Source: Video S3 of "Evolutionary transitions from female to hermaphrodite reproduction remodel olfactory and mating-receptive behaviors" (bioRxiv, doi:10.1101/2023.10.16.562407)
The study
The authors film mating encounters and attraction assays in closely related Caenorhabditis species, some with females and males and others with self-fertilizing hermaphrodites and males, and compare how females and hermaphrodites behave towards males.

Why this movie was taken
It is part of the basic description of mating encounters. A young adult C. tropicalis hermaphrodite is paired with a male of C. wallacei, its closely related male/female species. No mutation or drug is mentioned. The worms are on a bacterial food lawn on agar, in a single transmitted-light greyscale view; there is no fluorescent marker. The methods describe a Zeiss inverted microscope with a 10x objective and an EM-CCD camera. Playback is at 2x speed; the frame interval is not stated, and no clock or scale bar is visible in the two frames seen. The worms are not labelled by sex. The legend mentions one pair, but three dark worms are visible in the first frame and two in the last, so their identities are uncertain.

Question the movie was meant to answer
How do the hermaphrodite and the male move and behave when they encounter each other?

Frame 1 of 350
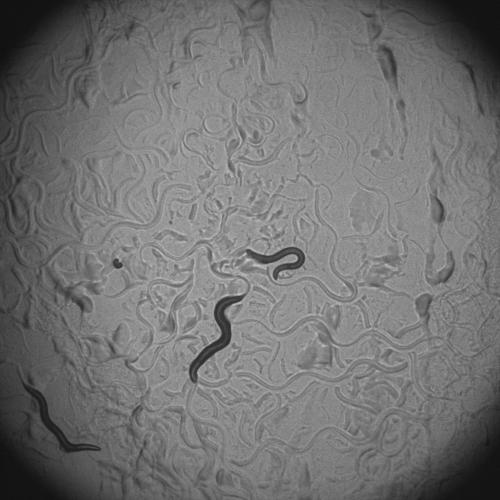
The system is a pair of nematodes whose mating depends on the behaviour of both partners. Each worm crawls by alternately contracting dorsal and ventral body-wall muscles, so bends travel along its body. In C. elegans, a male that touches a partner presses his sensory tail against her, backs along her body, turns sharply at her ends and searches for the vulva (PMC3618225) before inserting his spicules. A female needs his sperm to reproduce, whereas a C. tropicalis hermaphrodite makes her own and can do without him. The experiment therefore asks whether she tolerates, approaches or escapes a C. wallacei male.

At the start, no mating contact is under way: the three dark worms lie apart. The thickest, near the centre, holds a shallow S-shaped crawling posture; its girth, with one end drawn out to a fine spike and the other blunt, suits a hermaphrodite's tail and head. A close neighbour, folded into a deep hairpin, is only about three-quarters as long and as wide, as expected of a male, though no tail fan or vulva is resolved. A third worm, almost as thick as the first, lies well away, its role unknown. Sinuous tracks show that worms have already crawled extensively over this lawn. One still cannot reveal who is moving, or whether either has sensed the other.

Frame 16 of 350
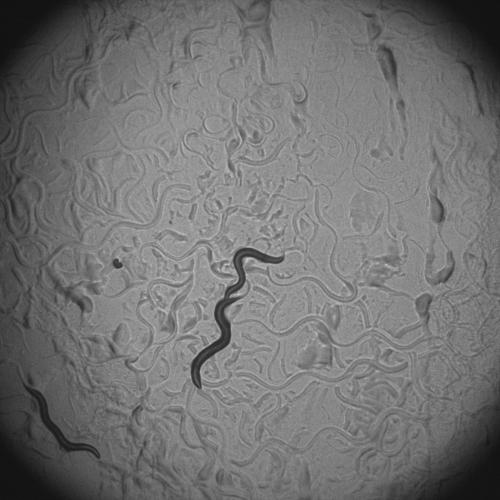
The formerly hairpinned worm, probably the male, closes the gap and makes first contact, while its thick partner stays almost where it was. The mover glides out of its turn with one end leading and the rest of the body threading through the bend behind it, so a muscle bending wave is carrying it along its own track. This supports the reorientation reading. Its leading tip curves toward the thick worm and touches that worm's slender, spiked end, probably a hermaphrodite's tail.

Which end of the male leads is not resolved. A forward-crawling head would be usual for a worm approaching by smell or along a track. But this tip is blunt and the body narrows less toward it than toward the trailing end, which suits a male tail; he may be backing into contact, as males do when they search with the tail. Chance contact is also possible.

The thick worm only shifts its blunt far end, consistent with head swings while feeding, and neither approaches nor flees. The distant worm likewise moves one end without travelling.

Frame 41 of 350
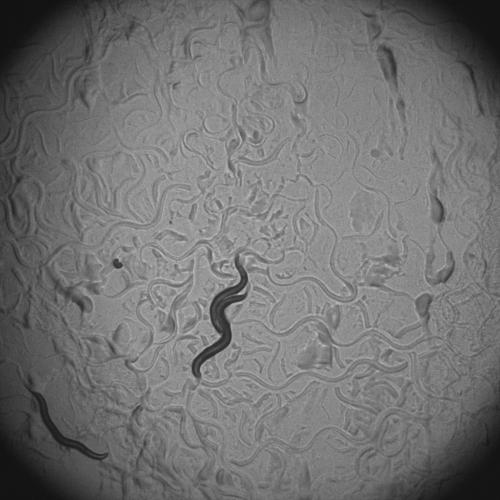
The mover, probably the male, deepens the contact by sliding along his partner's flank, and the partner does not flee. His trailing end threads steadily around the same bend the rest of his body took, so his body-wall muscles are still driving a travelling wave along his own track. His leading part now lies flush against the thick worm's posterior to midbody.

If that leading end is the tail, as its bluntness suggests, this is backward scanning and the search for the vulva has begun. If it is instead the head, his tail has yet to touch her. No tail fan is resolved to decide, but the close, lengthwise contact is what scanning requires.

The thick worm holds its S-shape for most of the interval, with small swings of its presumed head. Late on, that blunt end pulls back by about a tenth of a body length while its slender end protrudes farther, so she has probably begun to reverse. In C. elegans, touch to the tail usually drives a worm forward, so this is not the reflex expected from his first contact. The distant worm creeps a short way lengthwise, apparently uninvolved.

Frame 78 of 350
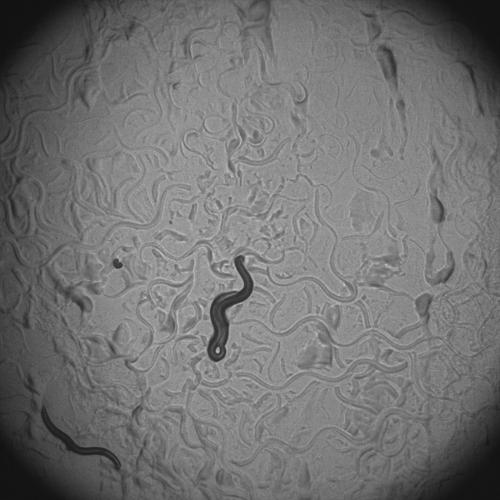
The male runs his leading end along his partner's flank to her head and turns around it, the clearest sign so far of mating behaviour. The two bodies align until their edges are hard to separate; his blunt tip reaches her head, the end of the pair becomes rounded, and by the latest frame a single slim body bends around a small gap there.

In C. elegans, a scanning male that reaches an end without finding the vulva curls his tail sharply ventrally and searches the other side (PMC2715377). This favours the reading that the mover's leading end is his tail, so scanning has probably been under way since contact. A tight head bend remains possible.

The hermaphrodite does not hold still: she reverses. Her head draws back through the bend while her tail pushes out beyond the opposite end, after his trailing tip has slid in alongside it. Backing away while he is at her head could be evasion, or a reversal triggered by touch on the nose. He passed her midbody without an evident stop; the vulva and spicules are not resolved. The distant worm crawls slowly onward, uninvolved.

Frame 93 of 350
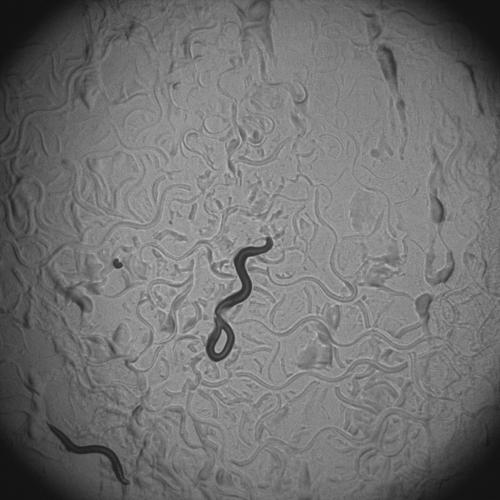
The hermaphrodite backs out of the male's turn, and the two are left touching almost end to end. Her spiked tail leads, advancing beyond its former position and swinging sideways, and her body follows the same bends, as a reversing muscle wave would produce. At the other end her head slips out from between the two limbs of the male's bent body.

That withdrawal opens the small gap into a long loop, which is his own slim body curved back on itself. His leading end, probably his tail, has rounded her head and reaches after it up the far side, so contact is now reduced to a short overlap near her head.

In C. elegans, hermaphrodites with their own sperm speed up when a male is in contact (PMC12843523), so her sustained backing could be evasion. A reversal triggered by touch to her nose, or an ordinary spontaneous one, would look the same. He has not lost her: his tail still meets her head. He did not stop at her midbody on this first pass, and spicule insertion is not resolved.

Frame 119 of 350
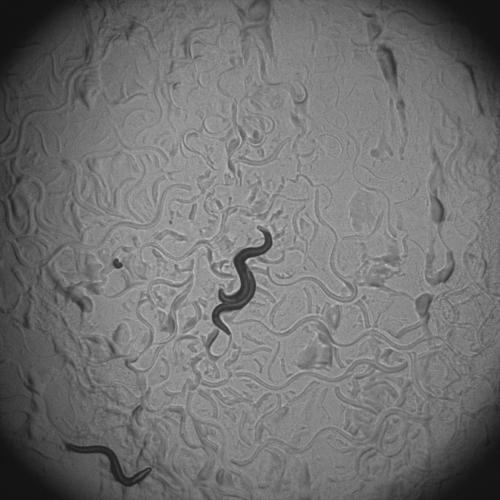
The male recovers full contact by scanning along the hermaphrodite's other flank. His leading end, now past her head, slides along her side toward her tail and appears as a bump that travels up her flank, while his trailing end retraces the loop and leaves an empty groove in the lawn. The thick stretch widens into two parallel bodies while her tail, at the far end of the pair, advances only slightly and hooks sideways, so her reversal is ending. The near-separation has not become an escape.

Beside his moving body, a second, blunter end emerges and curls. It is probably her head, displaced to one side as he slides past beneath it, because her body runs from it to the spiked tail.

Rounding one end and then running back along the opposite side with the same end in front is what a male does when he scans backward with his tail, so this supports that end being his tail. His trailing end tapers smoothly, as a head would. The sexes are inferred from size and tail shape. No vulval stop or spicule insertion is resolved. The distant worm crawls on, still uninvolved.

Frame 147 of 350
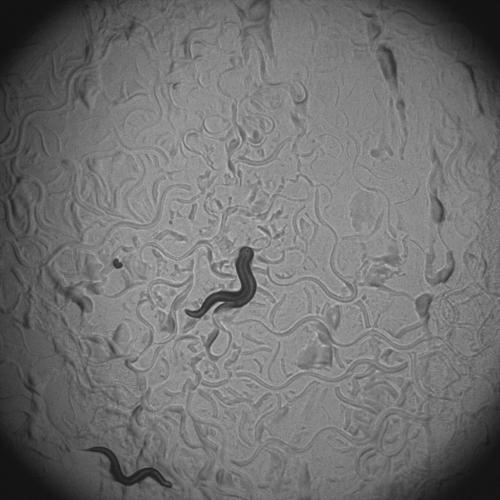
The two worms now slide past each other in opposite directions, and one bends sharply at the other's far end, as expected of a male turning while he scans. The blunt end that had curled beside the pair straightens, swings and advances well clear, behaving like a head, as the slender point at the opposite end of the pair draws in. These are probably the two ends of one worm, the hermaphrodite, crawling forward. Her partner's tapered end is meanwhile pulled up alongside her, and by the latest frame the pair's far end is rounded and blunt around a small dark spot.

This favours the earlier option that he is backing along her with his head trailing, and now curls his tail around hers, probably by contracting his ventral tail muscles. Her advance could be the start of leaving, or ordinary crawling, but contact persists. Tail fan, vulva and spicules remain unresolved, so the sexes are still inferred. The distant worm crawls on independently.

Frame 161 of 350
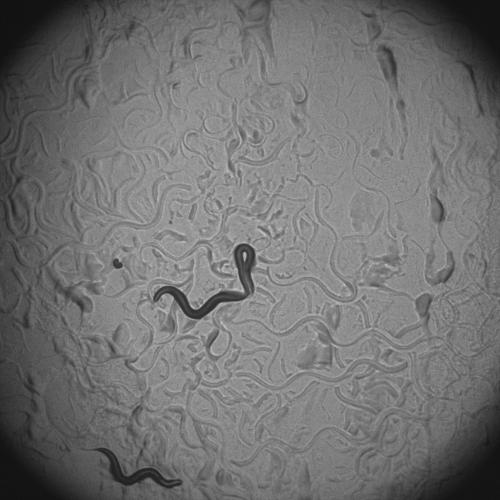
The hermaphrodite crawls forward out of full-length contact while the male completes a turn around her tail. Her head advances well beyond its former position, swings to one side and then hooks back, and her body follows through the same bends, as expected when muscle contraction waves drive forward crawling. The thick doubled stretch thins to a single body as she goes.

The fold left behind is the male's slim body bent double, with her tail at first lying between its two limbs. As she pulls her tail out, a gap opens inside the fold. His leading limb, probably his tail end, lies on the side she left by and still reaches her tail tip, while his trailing end is drawn up the other limb. This is the same manoeuvre he made at her head, now at her opposite end, and it starts a new pass.

Her steady advance may be evasion, since she is moving away faster than he can bring his tail around, but ordinary crawling would look alike. The contact is now very short. No vulval stop or spicule insertion is resolved. The distant worm crawls slightly onward, still uninvolved.

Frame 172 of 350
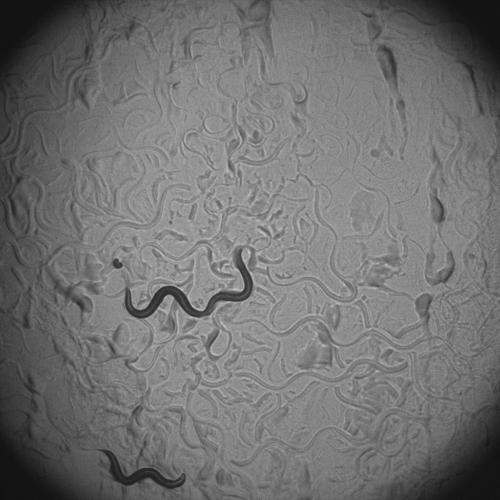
The male backs after the departing hermaphrodite and keeps hold of the very end of her. Her head swings to one side and then hooks back the other way, and each new bend is taken up by the body behind it, as expected of steady forward crawling. For a few frames the two worms are joined only tip to tip, her tail to his leading end, so that the chain is as long as both bodies added together. His leading end then gains on her and begins to overlap her tail.

His trailing end meanwhile threads around the hairpin until only an empty groove remains. The end in front is the one that rounded her tail, so he is probably following tail-first. In C. elegans, touch to the tail rays drives this backward pursuit through the backward command neurons (PMC3618225).

Her forward run is the closest she has come to shedding him. It suits evasion, although one short run cannot separate that from ordinary crawling. No vulval stop is evident, since his tail has only just regained her rear. The distant worm only bends one end.

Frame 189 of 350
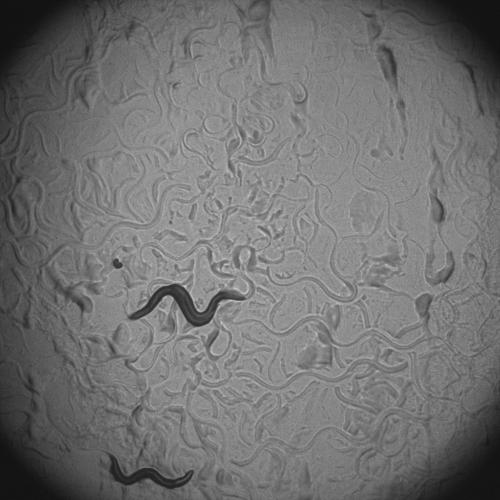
The chain folds back into broad side-by-side contact because both worms move: the male keeps coming while the hermaphrodite stops advancing and then backs up. His trailing end threads steadily around its bend and leaves an empty groove, so a muscle wave still carries him along his track, and his leading end shows as a shoulder sliding up her flank from tail toward midbody. Her head first only swings. It then draws back along its own curve, as in a reversal, and the overlapping bodies make the midsection much thicker.

Her change of direction brings her back against him, so it shortens the separation. It need not be receptive: she also reversed during his first turn, and switching between forward and backward crawling may be how she tries to dislodge him. A spontaneous reversal is possible too.

The same end of his body has led since he first touched her, so he is probably scanning again with his tail pressed to her side. His tail passes along her without a visible halt. Vulval stop and spicule insertion are not resolved. The distant worm crawls slowly onward, uninvolved.

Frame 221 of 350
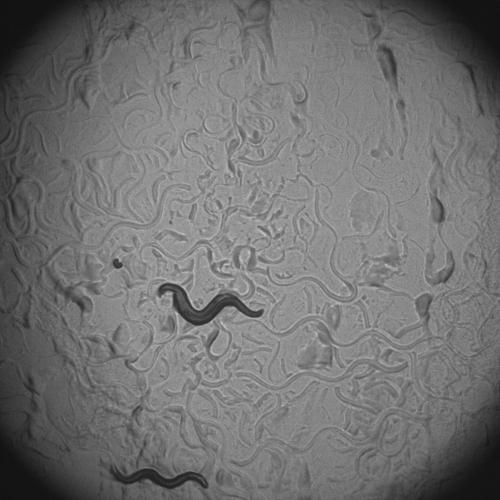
The hermaphrodite curls her head into a tight coil while the male slides along its outside, and she then backs out of it, without contact being lost. Her head bends down and inward first; the male's leading end follows around the outer side of the bend to her head, and his trailing end draws in along her body. As the coil closes, her spiked tail emerges past his trailing end.

The coil holds briefly and then opens in reverse. Her tail pushes out along a fresh path and her head retracts along the inside of the coil, so she is crawling backward. His end stays behind as the slender outer hook, then is drawn back along the same curve, while his other end moves toward her tail. He has thus reached her head but reversed with her instead of completing the turn around it.

A head coil followed by a reversal could be an attempt to break contact, or a response to his touch at her head. Since the pair barely travels, it does not free her. She is clearly not arrested. No prolonged stop at a vulva or spicule insertion is resolved. The distant worm creeps onward alone.

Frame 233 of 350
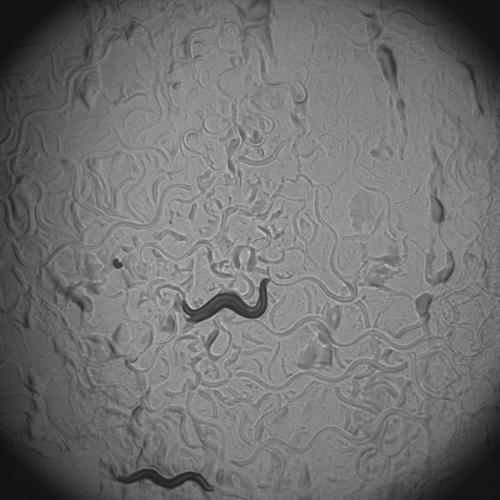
The hermaphrodite keeps crawling backward with the male aligned along her. The advancing end is her tail, drawn to a fine tip: it bends sharply and then extends along a fresh curve, with the bends passing forward along her body as a reversing muscle wave should. It looks like a head only because it is in front.

At the other end, the slender hook, which is the male's, threads back through its own bend and leaves an empty groove. As it withdraws, the blunter tip that becomes distinct beside it is probably her head, following the rest of her body. His opposite end lies along her posterior and gains on her tail, so he moves with her and slightly faster than she does.

He seems to be travelling against his usual direction, with the end that led every earlier pass now at the rear. If that end is his tail, he has switched to crawling forward to stay alongside a reversing partner. Her sustained backing, after a forward run and a coil, again shows her far from arrested, although he is not shed. Vulval stop and spicule insertion remain unresolved. The distant worm creeps on alone.

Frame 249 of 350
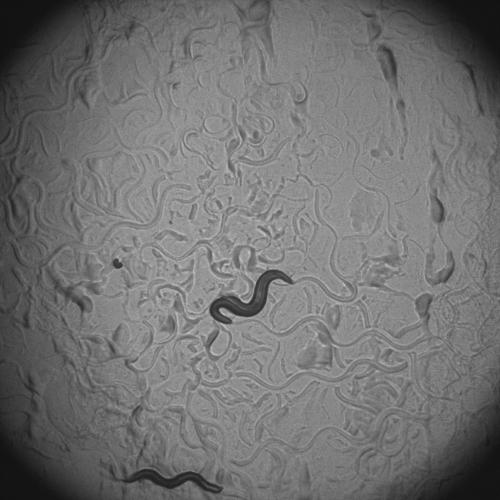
The hermaphrodite ends her reversal and turns forward again with a sharp bend of her head, while the male slides on in the opposite direction. Her tail first pushes on along an existing groove, and the two ends at the rear, his slender one and her head, lie side by side as a short fork and draw in together. Her head then bends under the bodies into a tight hook and pushes out away from the empty groove.

The hook lengthens while its bend stays nearly in place, so her body is threading through it behind her head; the limb leads into the thick, dark worm. A deep bend that joins a reversal to a forward run in a new direction is the usual way these worms change course. It is probably not a male tail turn.

Meanwhile his slender end draws back along her, away from her head, and his other end overtakes her tail at the front. They are therefore passing each other again, which shortens their overlap. Her change of course could be another attempt to leave. No vulval stop or spicule insertion is resolved. The distant worm is almost still.

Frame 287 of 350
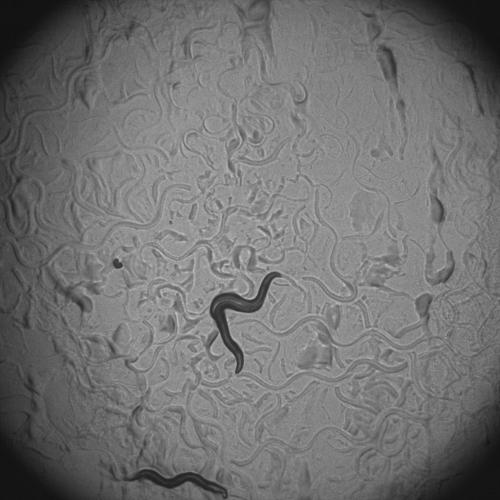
The hermaphrodite crawls forward until she has nearly pulled free, and the male then backs up along her and restores the overlap. Her head and dark, thick body lengthen the arm that began as the hook, while his slim body slides the other way past her tail until only a short stretch of each still overlaps. His far tip curls into a hook and swings in the open, probably a head searching.

That tip then stops, uncurls and withdraws along its own curve, leaving an empty groove, as a reversing muscle wave would produce. His other end, the one that led his earlier passes, travels forward along her flank from near her tail to beyond her midbody bend. This is backward scanning resumed after contact had almost been lost.

Her own arm keeps lengthening at first, then mainly swings its tip sideways like a searching head. The partners therefore play different parts in this cycle: her forward run draws them apart and his backing closes the gap. This fits evasion and pursuit, though it does not prove why she ran. Vulval stop and spicule insertion remain unresolved. The distant worm is almost still.

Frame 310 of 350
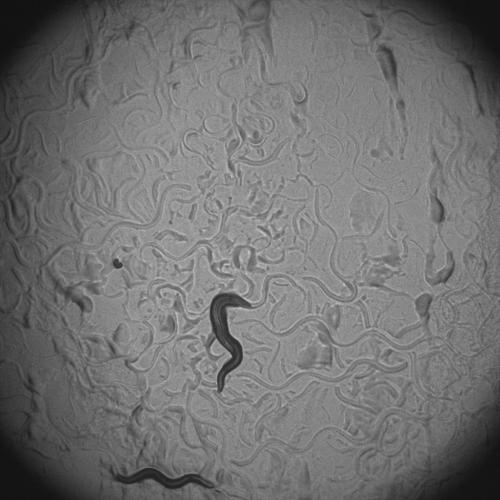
The male backs along the hermaphrodite until the two are almost fully aligned, and she keeps crawling forward. His trailing tip withdraws steadily along its own curve, leaving an empty groove, while his leading end moves up her flank as a pale-edged shoulder. Her head hooks sideways, then pushes on, and the body behind takes up the curve. Because he draws in more body than she sends out, the pair becomes shorter and thick along most of its length, with two parallel bodies visible.

The fine withdrawing point is the far end of the slim worm, which I have followed continuously from the open arm, so it is his trailing end, probably his head, and not her tail. This is another tail-first pass from her tail toward her midbody.

By the end his leading end slows relative to her, a little under two-fifths of a body length behind her head. That is somewhat forward of her midbody, where the vulva should lie. She does not slow as he arrives. No spicule insertion is resolved. The distant worm, which had been almost still, backs up by about a tenth of its length.

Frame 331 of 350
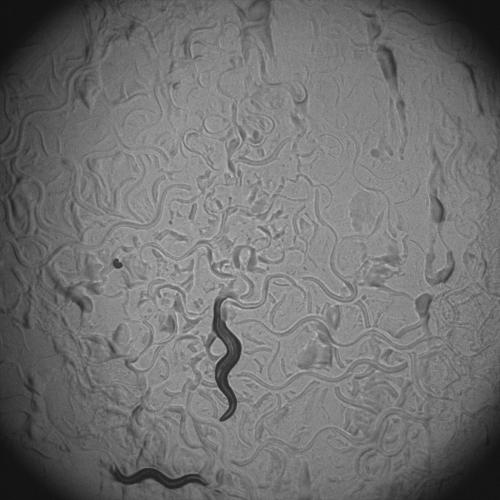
The hermaphrodite crawls forward and the male now travels with her at a fixed position. Her head swings one way and then hooks the other, and the bodies behind follow the same curves, as in a forward muscle wave. His leading end, probably his tail, stops gaining along her flank and stays a little under two-fifths of a body length behind her head, even as she moves on through the lawn.

At the rear, her thick body ends in a blunt shoulder, and a slimmer, paler body extends beyond it around the bend and leaves an empty groove. That slim piece is the male's trailing end, since her own length is already used up between her head and the shoulder. He is therefore overhanging her tail by about a quarter of a body length.

A male who has been sliding along his partner and then keeps station has stopped scanning. He may be holding near the vulva, which should lie close to her midbody, or may simply be carried in the shared water film; neither vulva nor spicules are resolved. Whatever his contact, she does not stop. The distant worm shifts slightly lengthwise, still uninvolved.

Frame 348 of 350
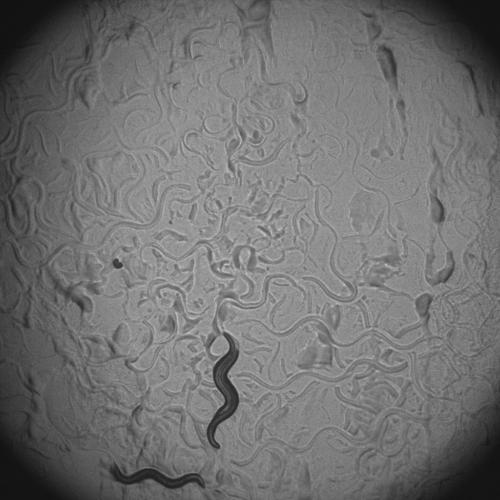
The hermaphrodite keeps crawling forward with the male still at the same place on her. Her head swings one way and then hooks back, while the slim rear slides out of its bend and leaves an empty groove. The bends stay almost fixed on the lawn as the bodies thread through them, as expected when the muscle wave passes rearward as fast as the worms advance, with little slip.

The two outlines can still be told apart at the ends. The male's pale trailing end extends a short way behind the blunt shoulder of her tail, and his leading end shows as a narrow pale gap against her anterior flank, still roughly two-fifths of a body length behind her head. He has hardly moved along her in this interval, so he is probably being towed or is backing at her speed with his tail held against her.

If his tail is near her vulva, this is the opposite of the arrest expected of a receptive female. She covers about a quarter of a body length without pausing, and he neither loses her nor slows her. Spicule insertion is not resolved. The distant worm only bends one end.

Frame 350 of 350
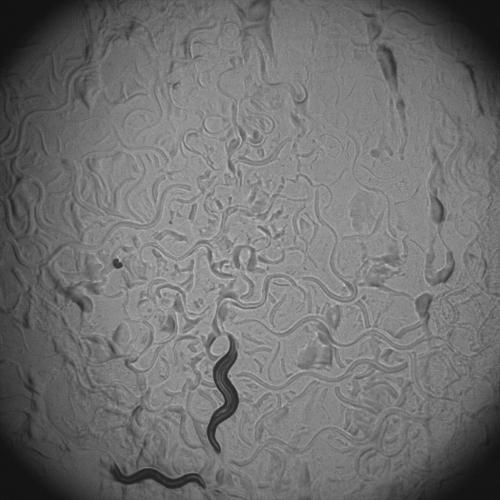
The hermaphrodite is still crawling forward, with the male held against her, as the movie ends. Her head pushes a little farther and its terminal hook straightens, while the rear draws along its bend by a similar small amount and the midbody bends stay in place. This is the same low-slip forward wave as before, with a head swing probably reversing direction.

The partners lie so closely together that they read as one thick body with faint lengthwise lines; his slim trailing end still projects behind her tail. Contact has lasted through repeated passes, turns at her tail and head, and partial separations, and she never clearly shed him.

Nor did she ever settle. She reversed, ran forward, coiled, reversed again and ran forward again, and in this last stretch she has kept crawling although his leading end has held its place near her midbody. The movie therefore shows no lasting arrest in response to the male, and her motion fits ineffective evasion better than acceptance, although her motive is not visible. The vulva and spicules were not resolved, so attempted or successful insertion cannot be judged. The distant worm is almost still.

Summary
A dorsal and ventral body-wall muscle wave drives each worm along its track, while mating in these nematodes requires the male to keep his tail on a partner long enough to find her vulva. The frame interval is unstated, so times are frame numbers. The slim, shorter worm is probably the male; the thick worm, with a spiked tail, is probably the hermaphrodite. He touched her tail (16), slid along her flank (41) and turned around her head (78) while she reversed out of his bend (93). He scanned her other side (119), turned around her tail (147) as she ran forward, and followed her until they touched only tip to tip (about 165). He caught up as she backed (189). She coiled her head and reversed (189–240), then turned sharply forward (249) and nearly pulled free (about 270). He backed along her (287–310) and then held one place on her while she crawled on (310–350). One end of his body led all but one stretch (about 210–265), so it is probably his tail. Tail fan, vulva and spicules were not resolved. The third worm crept forward, then backed up after 295.

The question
The movie answers this largely. The male approached, scanned and turned as males do in C. elegans (PMC3618225), and renewed contact whenever it thinned. The hermaphrodite never arrested: she alternated between reversals (40–115, 181–240) and forward runs (125–175, 245–350). From about 304 his leading end stayed a little under two-fifths of a body length behind her head, somewhat forward of midbody, and she still crawled on. In the companion movie of a C. wallacei pair, the female lies almost still once the male's tail is settled on her. In C. elegans, hermaphrodites speed up in contact with males, while C. remanei and C. brenneri females slow down (PMC12843523). This pair fits that contrast: no sedation, and probably ineffective evasion. Her motive, any vulval response and spicule insertion were not visible, and one pair cannot represent a species.

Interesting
1. The male stopped sliding and kept station while she crawled on (310–350). His tail may have been holding near her vulva, or he may have been carried in a shared water film. I am confident of the fixed position, not of its cause. Higher magnification of the vulva, or males without functional hook or spicule neurons, would separate these.

2. Her forward runs drew the pair apart and his tail-first movement closed the gap (147–189, 249–310). I am fairly sure of who moved in each step, but not that she was fleeing. Comparing her speed and reversal rate before, during and after contact, and in hermaphrodites depleted of self-sperm, would test whether contact drives them.

3. From about 210 to 265 the male moved with his usual trailing end in front while she reversed, then switched back. He may match her direction, or may have lost the tail cue. Labelling his head and tail would settle which end leads.

